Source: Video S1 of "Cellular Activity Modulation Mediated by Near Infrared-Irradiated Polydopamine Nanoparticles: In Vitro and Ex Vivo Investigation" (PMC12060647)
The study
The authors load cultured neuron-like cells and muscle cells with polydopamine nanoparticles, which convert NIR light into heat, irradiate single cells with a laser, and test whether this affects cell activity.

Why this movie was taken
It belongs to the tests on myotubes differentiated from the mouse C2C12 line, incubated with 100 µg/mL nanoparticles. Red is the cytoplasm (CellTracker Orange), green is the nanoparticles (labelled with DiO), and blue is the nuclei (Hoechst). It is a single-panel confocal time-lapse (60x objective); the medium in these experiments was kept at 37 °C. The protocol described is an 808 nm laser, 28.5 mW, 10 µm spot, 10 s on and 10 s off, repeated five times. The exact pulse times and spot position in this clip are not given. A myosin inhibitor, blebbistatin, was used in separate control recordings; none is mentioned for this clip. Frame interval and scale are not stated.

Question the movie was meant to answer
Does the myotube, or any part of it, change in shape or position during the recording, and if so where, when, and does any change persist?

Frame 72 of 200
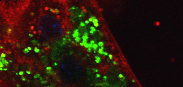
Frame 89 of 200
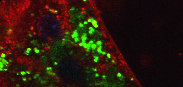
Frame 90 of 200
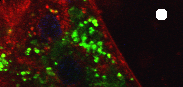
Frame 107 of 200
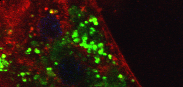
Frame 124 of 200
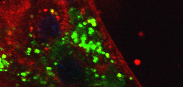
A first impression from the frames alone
Lasting shortening appears to lie beside the heated patch rather than in it. Seen: comparing the first and last frames, the lower clusters of the dense group end close to their start, while discrete DiO vesicles farther down under the margin are displaced inward and up, and the vesicle nearest the lower margin is among those displaced most, especially after the fifth pulse. The group itself stays slightly longer than at the start. Inference: the persistent pull is generated or stored in neighbouring, less heated cytoplasm, so a stretched hot patch could sit in series with a shortened neighbour. The notes describe the inward movement but not this gradient with distance. Positions are read by eye from contact sheets, so the gradient is approximate.

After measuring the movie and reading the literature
Cell edge beside heated spot shortens between pulses
In one cultured muscle cell warmed five times at one spot, the spot stayed stretched by about a tenth while markers under the cell edge just beside it ended closer to the spot, moving in during the pauses after each warming; whether this lasts, and what causes it, was not tested.

This is one cell in one movie, and three things cannot be tested: whether the change lasts, whether heating causes its net part, and what generates the force. There is no unirradiated or blebbistatin movie to track.

What is seen supports the first reader's comparison of first and last frames. The paper draws the laser spot on this same cell, over the dense particle group. That patch is longer than at the start in 20 of 20 cluster pairs in all five rests, by a median of 9-12%. Below it, distances from the lower clusters to vesicles under the margin change by a median of +1.3, -1.7, -5.1, -5.3 and -10.3% over successive rests. All 20 pairs are shorter only in the last rest, which is still moving at frame 200. Three of four strip vesicles end 10-13% closer; the fourth only 4%. Image patches in the strip agree: beyond the spot edge, 25 of 26 have moved back toward the patch. A synthetic compression was recovered accurately.

The gradient is not smooth with distance. It also depends on depth: five deeper vesicles end only 1-4% closer. The clearest multi-marker shortening touches the spot edge, where dimming suggests some warming.

Timing is the firmest part. In 5 of 5 cycles all four strip vesicles move down during heating and up during rest; five deeper vesicles do the same, so the timing is not special to the strip. Against 200 shifted timings the true one ranks 2nd for the strip and 26th for the unheated left side. The far strip segment, however, shortened more in pulses than in rests, and one inner segment lengthened by 13%.

The stretched patch beside a shortened neighbour is therefore measured in this cell. That the neighbour generates or stores the pull is inference. I favour incomplete recovery of a tense margin after each warming (about 50%). Whole-cell creep with a laser-driven oscillation on top (about 35%) remains serious, because the left side also creeps 3-5 px. Brightening of the lowest vesicle suggests some out-of-plane motion.

The paper calls the contraction reversible and confined to the irradiated area; its kymograph shows the margin and, by eye, a slight inward shift at rest. The nearest opened work shows incomplete return after local RhoA activation, and heated myofibrils shorten reversibly. What remains new is the residual stretch beside a strip that closes in during rests, in one cell.

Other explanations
1. Slow whole-cell creep or retraction with a laser-driven oscillation on top (about 35%). For: the unheated left side creeps 3-5 px downward by the end; the upper margin moves in 1-3 px; the strip's net shift cannot be separated from creep without an unirradiated recording. Against: left-side motion is not locked to the pulses (rank 26 of 200, versus 2 for the strip), and strip motion before pulse 1 is small and opposite in sign.
2. Out-of-plane motion or tilt of a thin margin (about 10% alone, perhaps contributing). For: the lowest vesicle brightens from 1.3 to 2.2 thousand grey levels. Against: red texture matches stay about 0.8-0.97 in the strip and overall sharpness is 0.253 to 0.245.
3. The reader's version, a pull generated in neighbouring, less heated cytoplasm (about 15% in that form). For: the patch extends rather than shrinks. Against: the largest multi-marker shortening touches the spot edge, where red dimming is about 0.84-0.92 (0.73 in the patch, 0.97 at the lowest vesicle), and it occurs after heating stops. Generation versus storage is untested.
4. One vesicle carried by transport: rejected for the strip (image patches agree), though the lowest vesicle (-5.1 px) exceeds nearby red texture (-3.2 px).
5. Rigid drift: rejected; left and right move oppositely along the margin.

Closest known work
Nearest opened: PMC5477492 (passages): local RhoA activation moves stress fibre puncta about 3 um toward the activated zone, relaxing to about 1 um from the start. Same: motion outside the zone and incomplete return. Differs: non-muscle, 15 min, activated zone contracts and neighbours relax after it stops.
PMC12060647 (source, opened): same cell; reports reversible, confined displacement; no strip shortening or residual patch stretch.
PMC10591409 (passages): heated skeletal myofibrils shorten during heating and lengthen after. Differs: here the patch extends and the neighbour closes in after heating.
PMC7179743 (passages): review citing Marino et al. 2017 (2.4% shortening of C2C12 myotubes, 36.5 to 41.5 C); the original was not read.
PMC3182863: abstract only, half-sarcomere model.
Left as new: in one cell, a residual stretch of the warmed patch beside a margin strip that closes in during rests. Incomplete return after local activation is not new.

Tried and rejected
Rigid drift, single-vesicle transport, tracker bias and global focus loss were rejected. Not supported: cycle-by-cycle mirroring of patch stretch and strip shortening; a smooth increase of shortening with distance (vesicle 119,73 and non-monotonic texture); retraction timing peculiar to the strip (deeper vesicles share it). Failed tracks (28,70; 43,50; 98,31; low final correlation) are not used as evidence. Noisy strain-map values left of x about 50 and at the lower corner (few patches) are not interpreted. Edge fits failed at one point (s=70, ON4). Pulse-timing test: two of 200 shifts did as well or better, counting the true one.

